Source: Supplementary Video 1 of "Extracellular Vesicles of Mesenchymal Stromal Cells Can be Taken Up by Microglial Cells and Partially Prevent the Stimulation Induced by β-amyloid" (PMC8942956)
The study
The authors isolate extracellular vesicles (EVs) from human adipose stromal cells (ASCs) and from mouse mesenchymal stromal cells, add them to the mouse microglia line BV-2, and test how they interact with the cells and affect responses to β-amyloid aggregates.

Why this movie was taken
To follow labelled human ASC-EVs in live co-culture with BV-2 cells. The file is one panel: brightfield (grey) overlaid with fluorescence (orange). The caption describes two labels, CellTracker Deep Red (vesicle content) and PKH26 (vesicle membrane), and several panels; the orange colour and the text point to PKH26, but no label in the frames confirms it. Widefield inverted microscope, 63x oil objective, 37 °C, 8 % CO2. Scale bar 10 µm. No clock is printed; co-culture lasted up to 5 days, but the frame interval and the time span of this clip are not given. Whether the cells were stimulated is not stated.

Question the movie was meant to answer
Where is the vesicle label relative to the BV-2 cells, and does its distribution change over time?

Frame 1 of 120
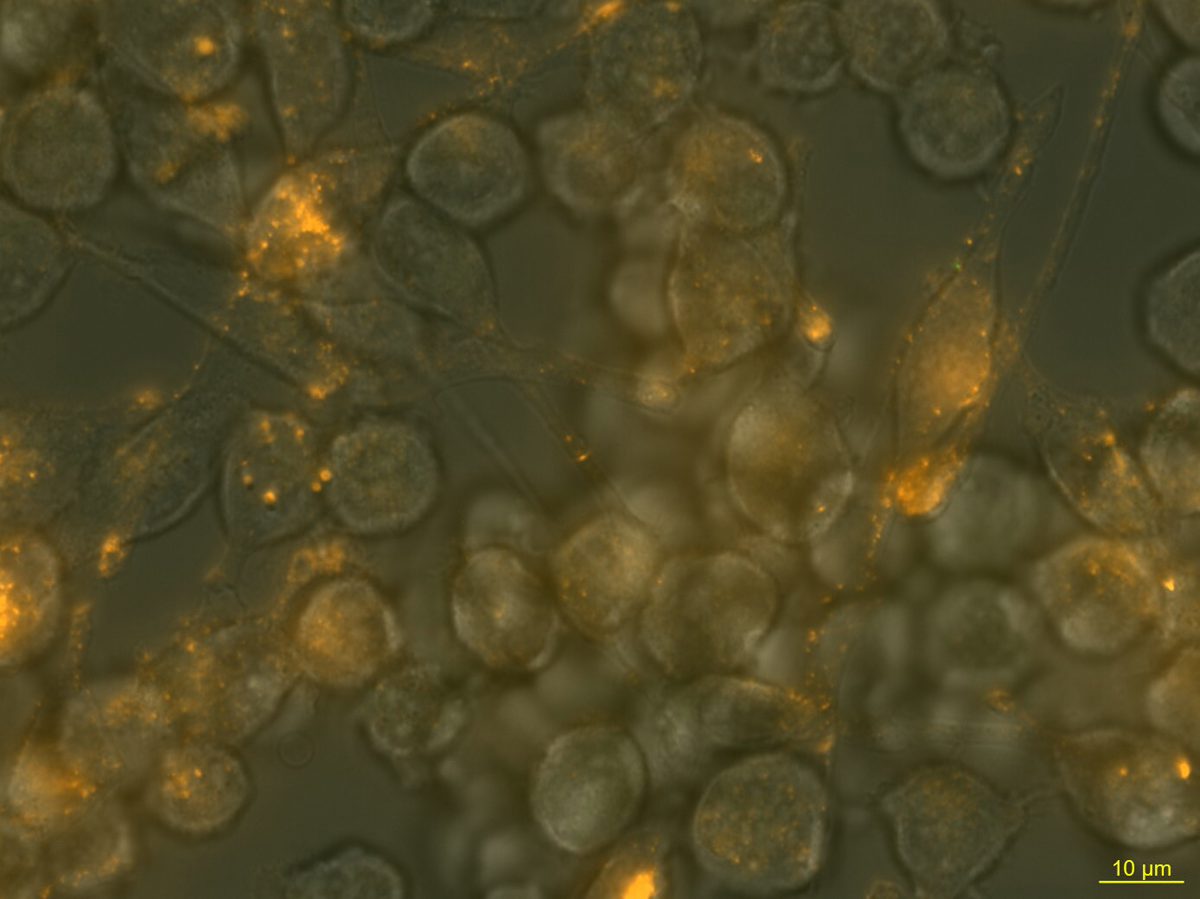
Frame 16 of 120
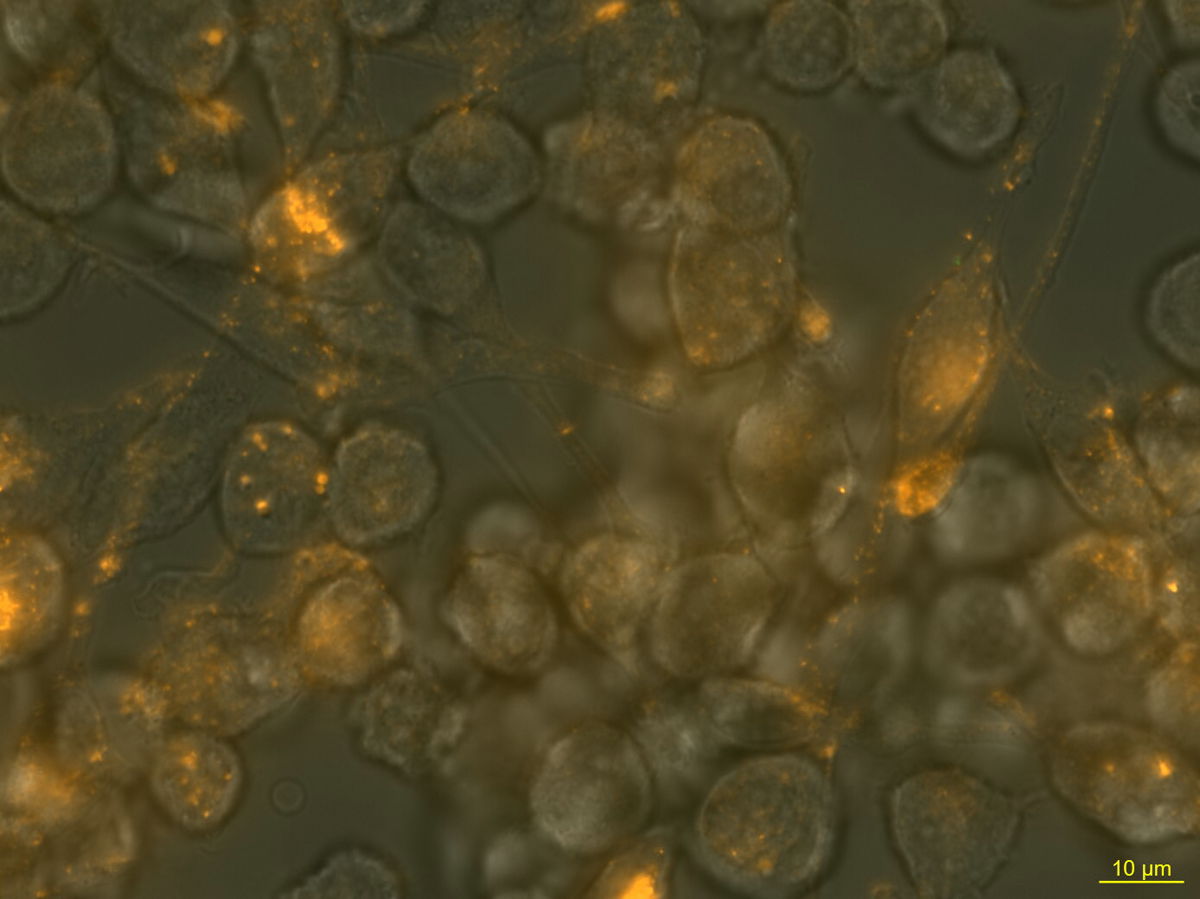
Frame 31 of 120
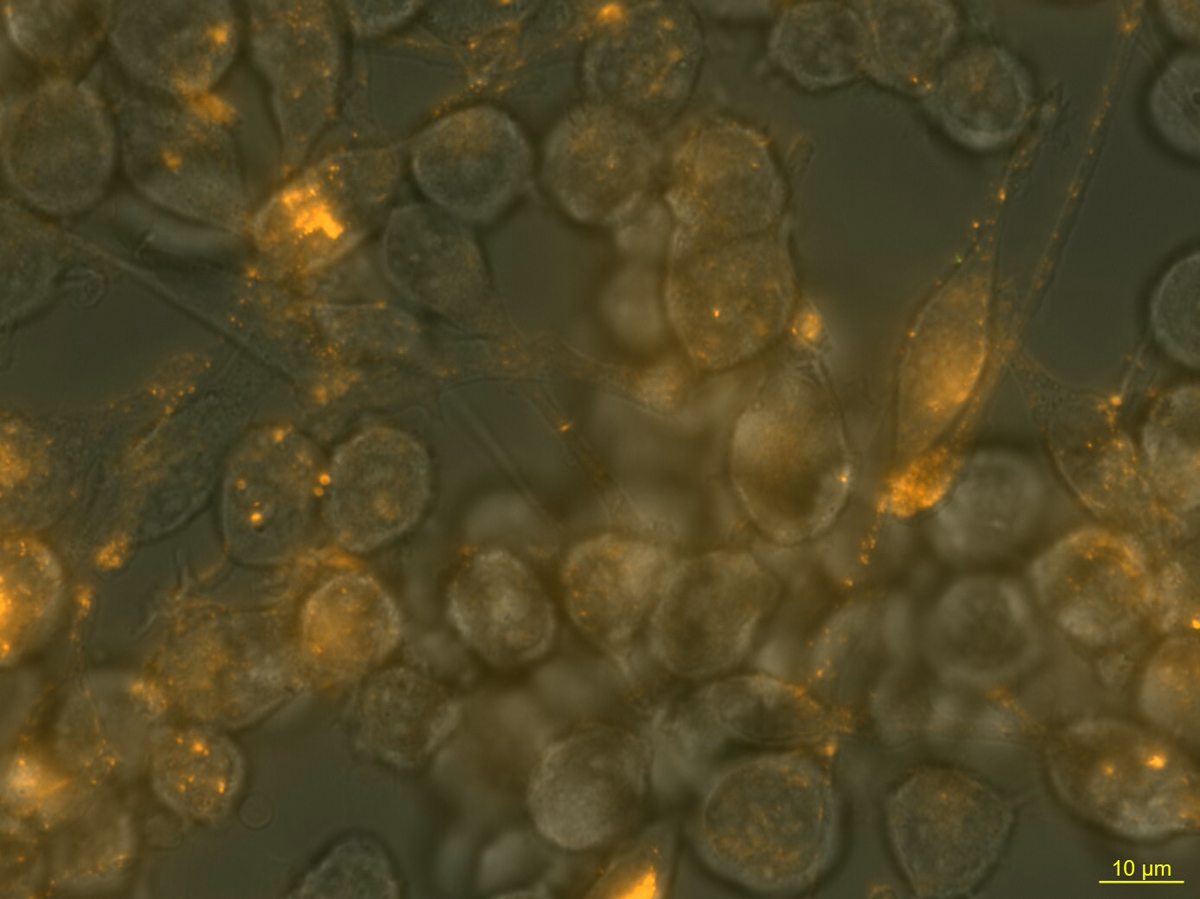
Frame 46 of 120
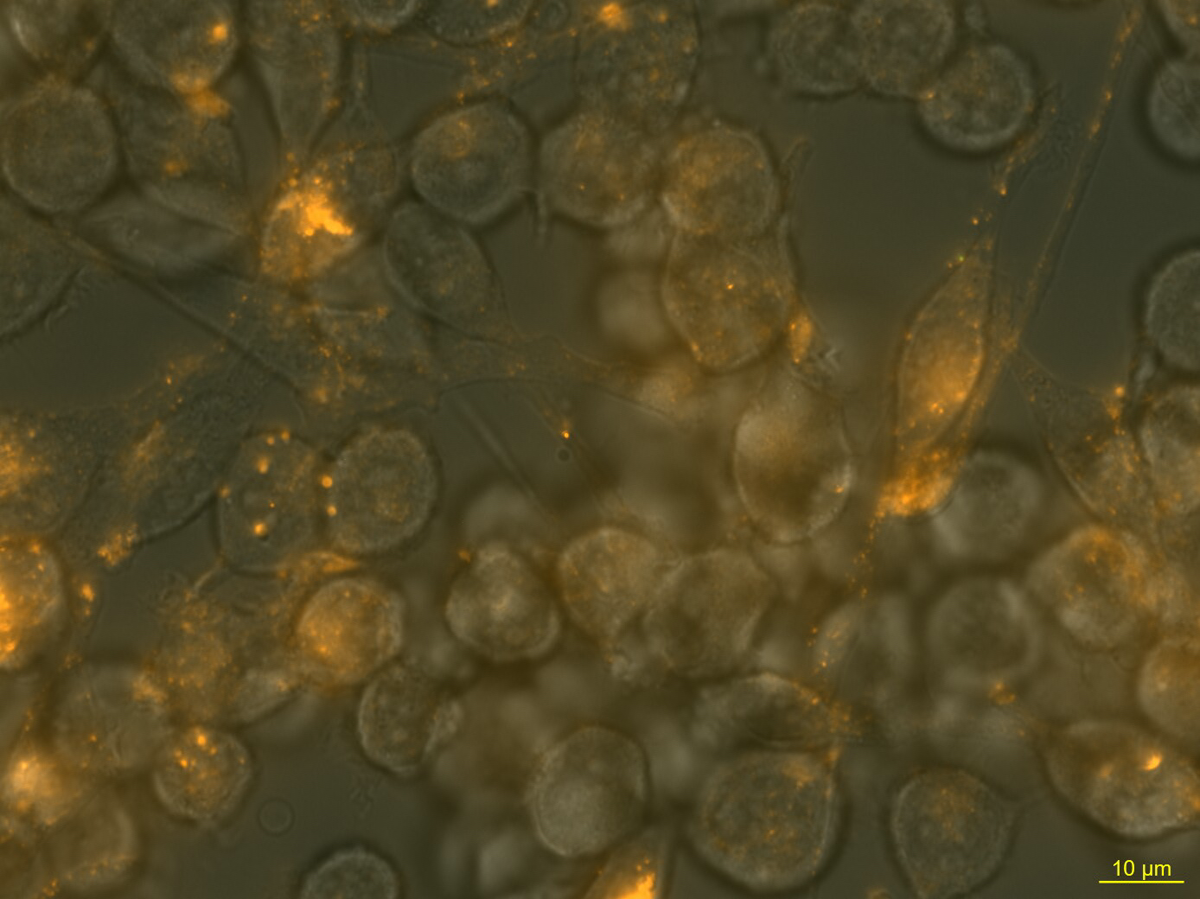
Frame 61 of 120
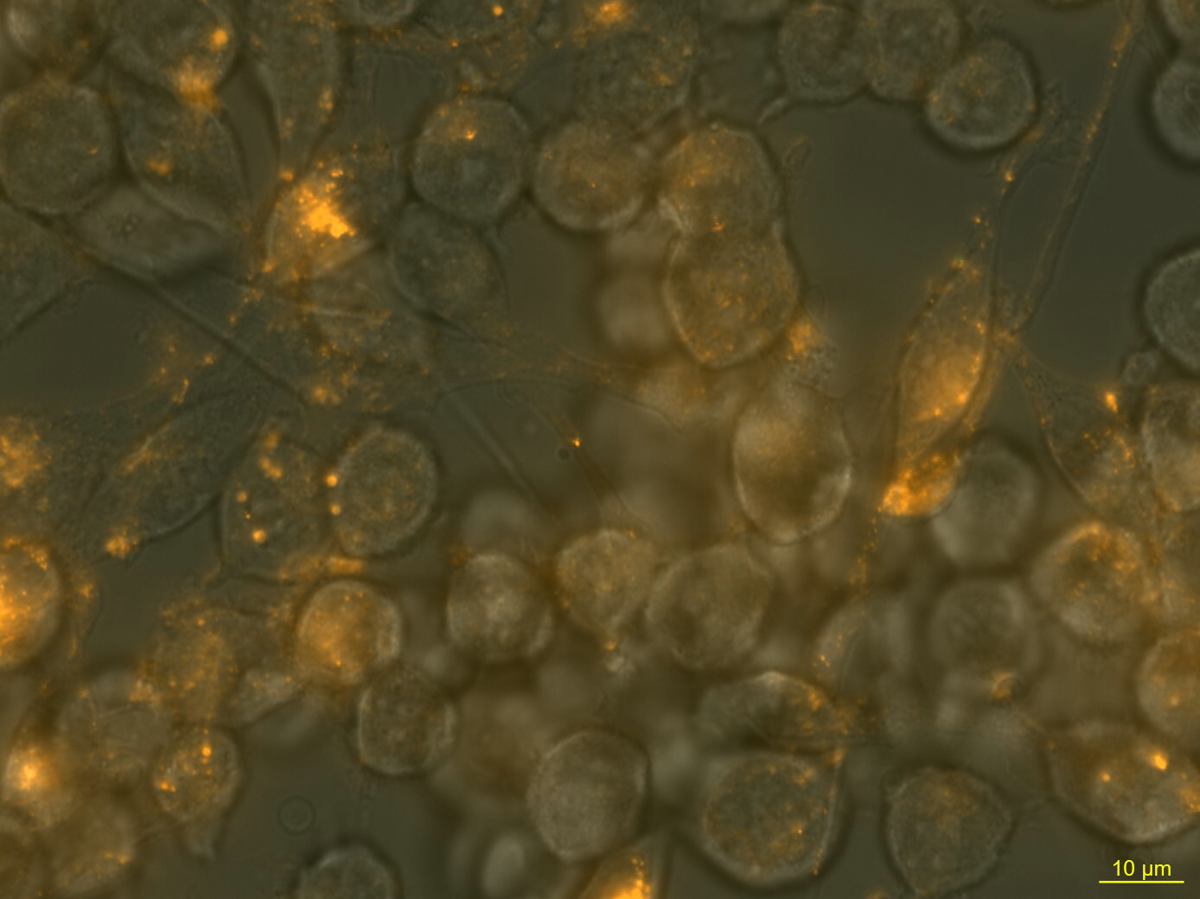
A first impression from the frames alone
A persistent string of label puncta links the heavily loaded cell to a lightly loaded spread cell. Puncta form a narrow beaded line running from the base of the heavily loaded cell toward the spread cell. The line is loose early on, becomes straighter by about frames 62-71, and is still there late in the clip. The notes do not explain it. It could be a thin process or nanotube-like bridge carrying endosomes between cells with very different loads, a retraction fibre with label left on it, or just label under the edge of a lamella. A bridge would be a possible route for passing label on, but no net movement along it into a neighbour is shown.

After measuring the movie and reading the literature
Vesicle dye beads line a cell's edge
In one four-minute clip, one beaded line of vesicle dye between a heavily loaded microglial cell and a spread neighbour is real; half of it lies on the edge of a thin cell sheet, its beads mostly jiggle in place, and no delivery into the neighbour was seen.

Limits first. This is one line in one clip, with no second movie, no membrane marker and no two-colour mixture of cells. Which cell owns the line, and whether label crosses into a neighbour, cannot be tested here. One test also went partly against my reading (below).

Seen: a heavily loaded BV-2 cell and a flatter, lightly labelled spread cell have a beaded orange line between them, about 19 µm over the measured stretch. Six to seven puncta per frame sit in a band 3 µm wide, and the adjoining sheet is almost free of them. The line is bowed at first, sparse at frames 31-50 and straighter from about frame 60, with a patchy lower third late on. A brightness step at frame 72 neither makes nor removes it.

What is under it? On the lower half, brightfield shows a thin edge, and the sheet side is rougher than the gap side in 50 of 50 early frames even with label masked; the contrast fades as a second lamella fills the gap. A control process crossing open gap is smooth on both sides. So the lower half borders a cell sheet. On the upper half the same test fails (13 of 72 frames before frame 73), where a ridge and a cell border confuse it. I hold the sheet-margin reading at 60 % and leave a bridge at 20 %.

Do the puncta move? They are individually trackable (21 tracks against a shuffled mean of 1.05) but mostly confined: displacement levels off within about 16 frames. At the strict link, directed moves are no commoner than in shuffled frames. Two runs stand out, one each way, among 6 long tracks; the longer covers about 3.7 µm in 25 frames, or 50 s if the supplement's 2 s interval applies. Traffic is thus rare, not a steady flow, and its cause is untested. No delivery was seen, but the region measure used was not shown to detect one punctum.

The source paper already cites this movie for exchange 'via cell junctions' over 5 days and spread by 'tubuli', without tracks. Its supplement gives a 240 s clip, too short to show a five-day process by itself. Its figure shows puncta along margins of loaded cells. Transfer between microglia by actin-based links is known with marked donors (PMC8527836). PKH26 spots need not be vesicles. What remains is a caution: this line, at least its lower half, can be read as a sheet edge, and is not evidence of passage.

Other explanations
1. Tube or nanotube-like bridge joining the cells, at least in the upper half or lying on the margin (about 20 %). For: narrow line reaching near both cells' label; mobile puncta; upper-half edge test failed; source authors claim 'tubuli'. Against: lower half borders sheet, unlike the control process. No entry into a neighbour seen: spread-cell orange was 12.6, 12.1, 13.5, 14.2, 12.6, 14.4, 13.6, 14.0 over eight blocks, with post-step blocks slightly higher (scaled by a fitted gain), and the loaded cell was flat at 53-56. This region mean was never shown to detect one arriving punctum, so it does not exclude transfer.
2. Retraction fibre with label left on it (about 10 %). For: parallel thin lines at frames 31-34; displacement mostly confined. Against: two micrometre-scale runs.
3. Extracellular label or non-vesicular PKH26 particles on the cell edge (about 10 %). For: such particles form and are taken up, and FBS was used to stop staining here. Inside versus outside cannot be told.
4. Display, drift or splice artefact (<1 %): the line precedes and outlasts the step at frame 72; drift is small.

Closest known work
Nearest, opened: PMC8942956 (source): the same movie, said to show passage by junctions or 'tubuli'. What is left as new is only the measurement: one line, its lower half on a sheet edge, mostly confined puncta.
PMC8527836 (opened, passages): microglia pass alpha-synuclein from overloaded to naive cells by F-actin connections, 37 transfer events analysed. Same: unequally loaded microglia, thin contacts, puncta. Differs: cargo, marked donors and acceptors, transfer shown.
PMC11234280 (opened, passages): cardiomyocyte EVs reach neighbours by nanotubes. Differs: heart cells, genetic CD9-EGFP label, actin block.
PMC12087298 (opened, passages): PKH26 makes non-vesicular particles; bears on what the puncta are.
PMC12002979, PMC11257967: not opened, search listings only. I found no paper on EV puncta along a lamella margin in these limited searches.

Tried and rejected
Immobile-punctum control failed (picker jumped about 48 px); frame shuffling replaced it, which tests identity but not localisation noise. First process controls were off-axis; the re-centred one is flat on both sides. Sheet-edge test on the upper half went against the reading (13 of 72 frames). Directed net motion at the strict link was no better than shuffled frames; my earlier 'two-way traffic' wording is withdrawn and replaced by two runs. Mean step along the line -0.012 +/- 0.101 px, so no net drift. One 56-81 run is the same event as a 69-81 run at 8 px linking, so it is counted once.

